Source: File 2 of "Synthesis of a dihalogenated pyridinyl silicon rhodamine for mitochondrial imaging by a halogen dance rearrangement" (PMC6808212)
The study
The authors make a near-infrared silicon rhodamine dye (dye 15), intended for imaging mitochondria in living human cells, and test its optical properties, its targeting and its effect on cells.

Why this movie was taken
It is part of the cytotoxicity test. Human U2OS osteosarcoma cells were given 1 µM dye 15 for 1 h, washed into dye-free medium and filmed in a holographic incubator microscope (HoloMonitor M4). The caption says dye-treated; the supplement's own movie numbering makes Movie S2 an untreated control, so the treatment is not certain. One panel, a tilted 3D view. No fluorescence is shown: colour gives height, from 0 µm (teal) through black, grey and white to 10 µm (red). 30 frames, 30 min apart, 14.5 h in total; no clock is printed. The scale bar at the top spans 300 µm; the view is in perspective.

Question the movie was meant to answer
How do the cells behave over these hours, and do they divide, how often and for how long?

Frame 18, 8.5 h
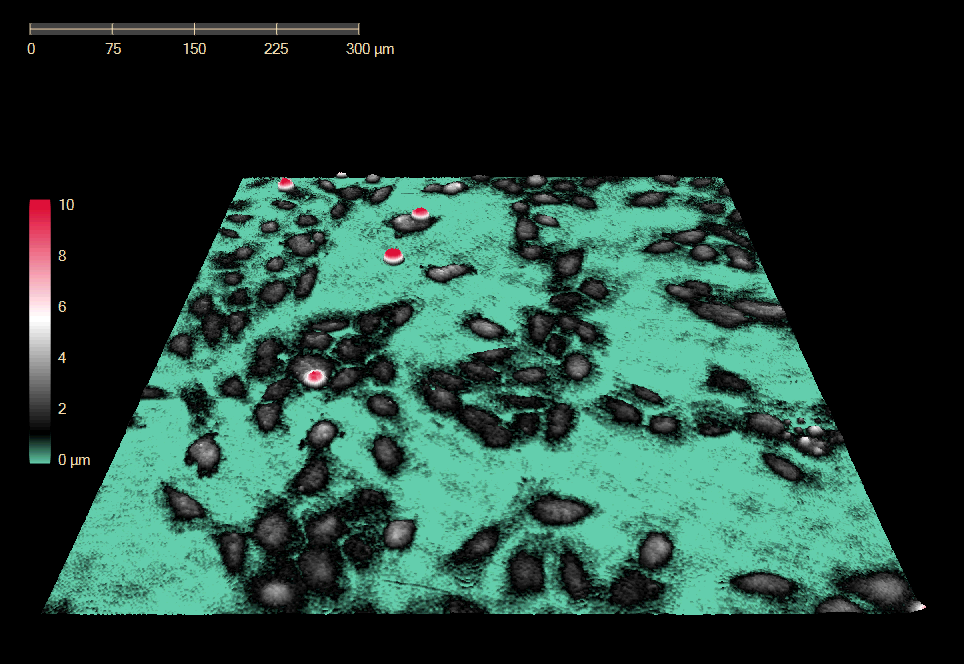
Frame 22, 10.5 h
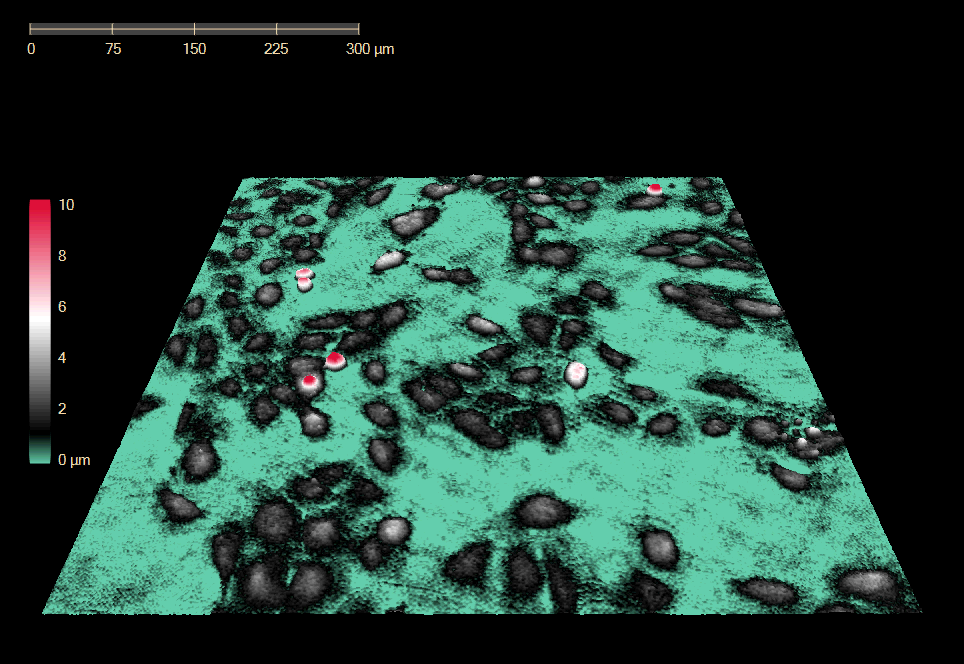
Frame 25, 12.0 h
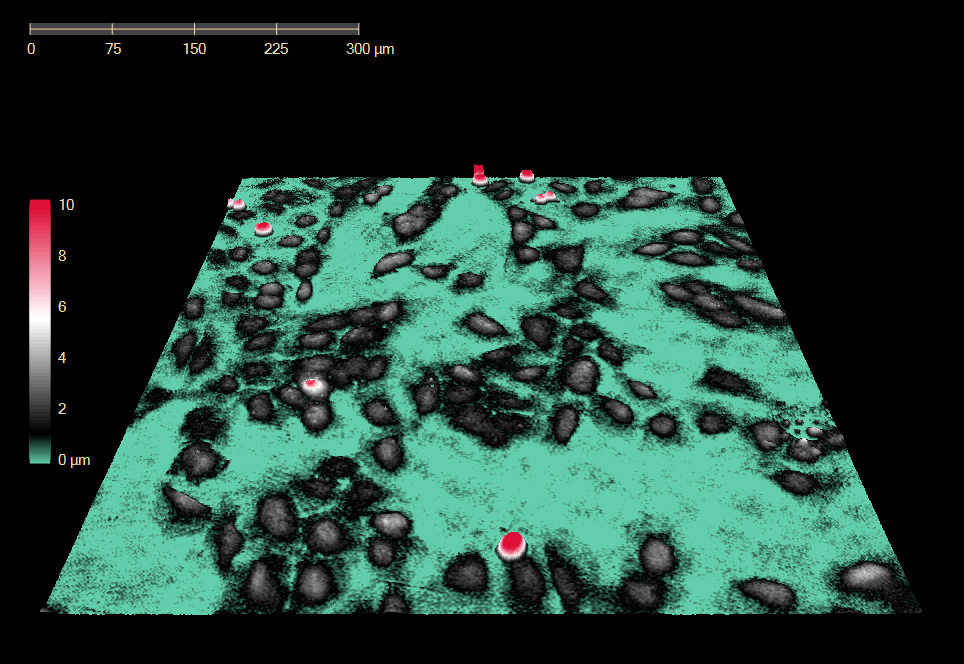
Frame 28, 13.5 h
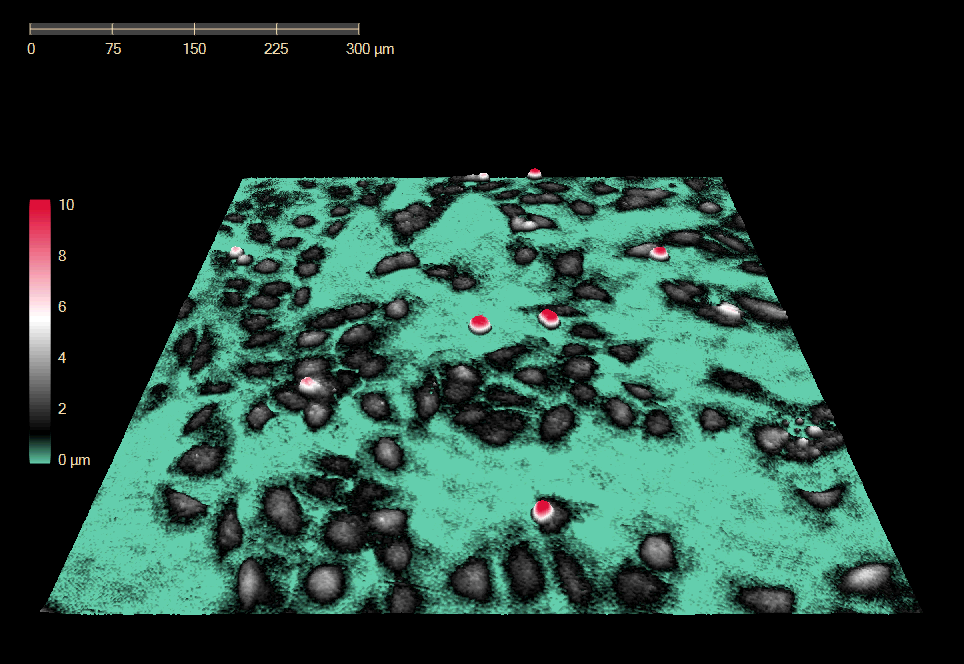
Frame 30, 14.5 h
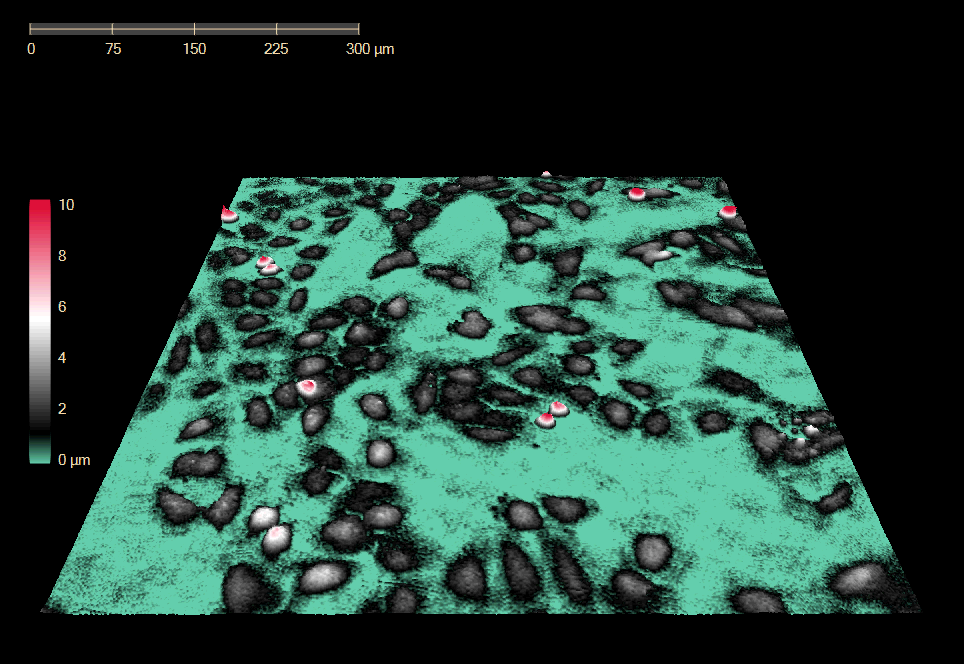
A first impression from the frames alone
Two separate peaks merge back into one elongated cell that never separates, a furrow-regression candidate. Seen: two tall peaks at 9.0 h are replaced by one continuous body at 9.5 h, which flattens and remains a single elongated or arched body through 14.5 h. The first spindle-shaped cell nearby resolves into two low cells over a similar time. Established: a furrow that regresses yields a binucleate tetraploid cell. Inference: this is the strongest cytokinesis-failure candidate, but pressed daughters at an oblique view angle could look the same.

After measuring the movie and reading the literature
Dividing cell looks rejoined; failed division not shown
A dividing cancer cell showed two peaks and then looked like one cell until filming stopped 5.5 hours later; four of six divisions with this smooth rejoined look later came apart, one of them only after 6.5 hours, so a failed division is possible but not shown.

When an animal cell divides, a furrow pinches it in two. If the furrow reopens, one cell with two nuclei remains. The first reader proposed this for a U2OS cell that showed two peaks and then one body. The test that would settle it, seeing nuclei and membrane, cannot be run on this file.

What was seen is real. The isolated cell rounds up at 7.5-8.5 h, shows two peaks 14 µm apart at 9.0 h, and is one body from 9.5 h to the last frame at 14.5 h. No frames are repeated.

I converted colour to height and flattened the perspective. Before mitosis the cell had one summit. After the merger two lobes returned: 10-14 µm apart up to 12.5 h, then 19-22 µm apart in four of four frames from 13.0 h, with a dip to 0.80-0.87 of the peaks that did not deepen further. Two nuclei in one cell could do this, and so could two touching daughters. Volume fits both.

Other divisions are the useful test. Of 25 automatically found two-peak events in four movies, six became a smooth, uncrowded single outline in the next frame. Four of the six later came apart, after about 1.5, 2.5, 2.5 and 6.5 h. Two had not: this cell at 5.5 h, and one near (64,420) µm at 7 h. The slow one, in File 3, was smoother than our cell and also large and slow to flatten; a boundary appeared at 6.0 h and two outlines at 7.5 h. So a merged outline can be temporary for longer than our cell was watched. That rests on one cell, and its two parts do not add up to the earlier volume, probably because the thin one is under-measured.

The same count also speaks against me: three of the four that parted did so by 2.5 h, so our cell is late. I therefore put touching or bridged daughters at about 60% and furrow regression at about 35%. The (64,420) cell has at least as good a claim as the reader's "strongest" candidate.

The paper counts and times divisions and reports no toxicity; what I read does not discuss failed cytokinesis, and its Figure 3 ends with daughters touching. Treatment labels conflict, so nothing is said about the dye. Furrow regression is well documented, and is discussed in a U2OS live-imaging paper; two daughters becoming one round cell has been filmed in a spheroid. The appearance is real, the outcome unresolved, and the process already known.

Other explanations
A. Furrow regression to a binucleate cell: about 35%. For: one outline to the end, whole-pair volume, dip not deepening, later than 3 of the 4 that separated. Against: 1 of 4 took 6.5 h; no nuclei, membrane or midbody seen; lobes move apart. A second cell in this movie at (64,420) µm has an equal or better claim: one body for 7 h, volume 1390-1560 from 8.5 h except one frame merged with a neighbour, notch at 14.5 h.
B. Display artefact (tilt, occlusion, colour cap) as the whole explanation: about 3%. The cell is isolated and well resolved, but a narrow gap across the line of sight could be hidden.
C. Collision of unrelated cells or tracking error: about 2%. The cell was isolated before and after.
D. Dye effect: untested. Both unresolved cells are in this movie, which the paper calls treated and the supplement's numbering calls control; 2 cells in 1 film cannot show an effect.

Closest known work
Nearest: PMC12217976 (passages opened): live U2OS imaging with histone and tubulin markers; states that persistent bridges can end in furrow regression and binucleate progeny. Same cell line and proposed end point; differs in markers and replication stress.
PMC5438690 (passages opened): in a spheroid two daughters rotate and become one round cell by time-lapse. Closest in appearance; different cells, 3D culture.
PMC5412395 (passages opened): review; time-lapse furrow regression under v-Src. Different cause and cells.
PMC4910772 (passages opened): nanotubes in the furrow give binucleate cells; virtually no multinucleated cells in controls after 72 h. Different cause.
PMC5702049 (abstract only, not opened): 70% of sister cells in intestinal organoids stay neighbours.
Left as new: at most a label-free height record of one unresolved case.

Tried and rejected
Display volume to tell one cell from two: a touching pair and a binucleate cell give the same total. Lobe depth as proof of two cells: 43 of 205 elongated outlines, possibly including touching pairs, show it. Raising the height threshold: the body splits only near its tops (2.7-3.5 µm) from 12.0 h, so no boundary reaches the base. Neighbouring division and File 5 cell at (259,396) as comparators: the neighbour had no clean two-peak frame, and the File 5 cell kept a groove (saddle 0.68-0.89), so both are weaker than the File 3 cell. Automatic tracking fails in crowds; values flagged C and tracks that jumped were not used. No failure rate given.

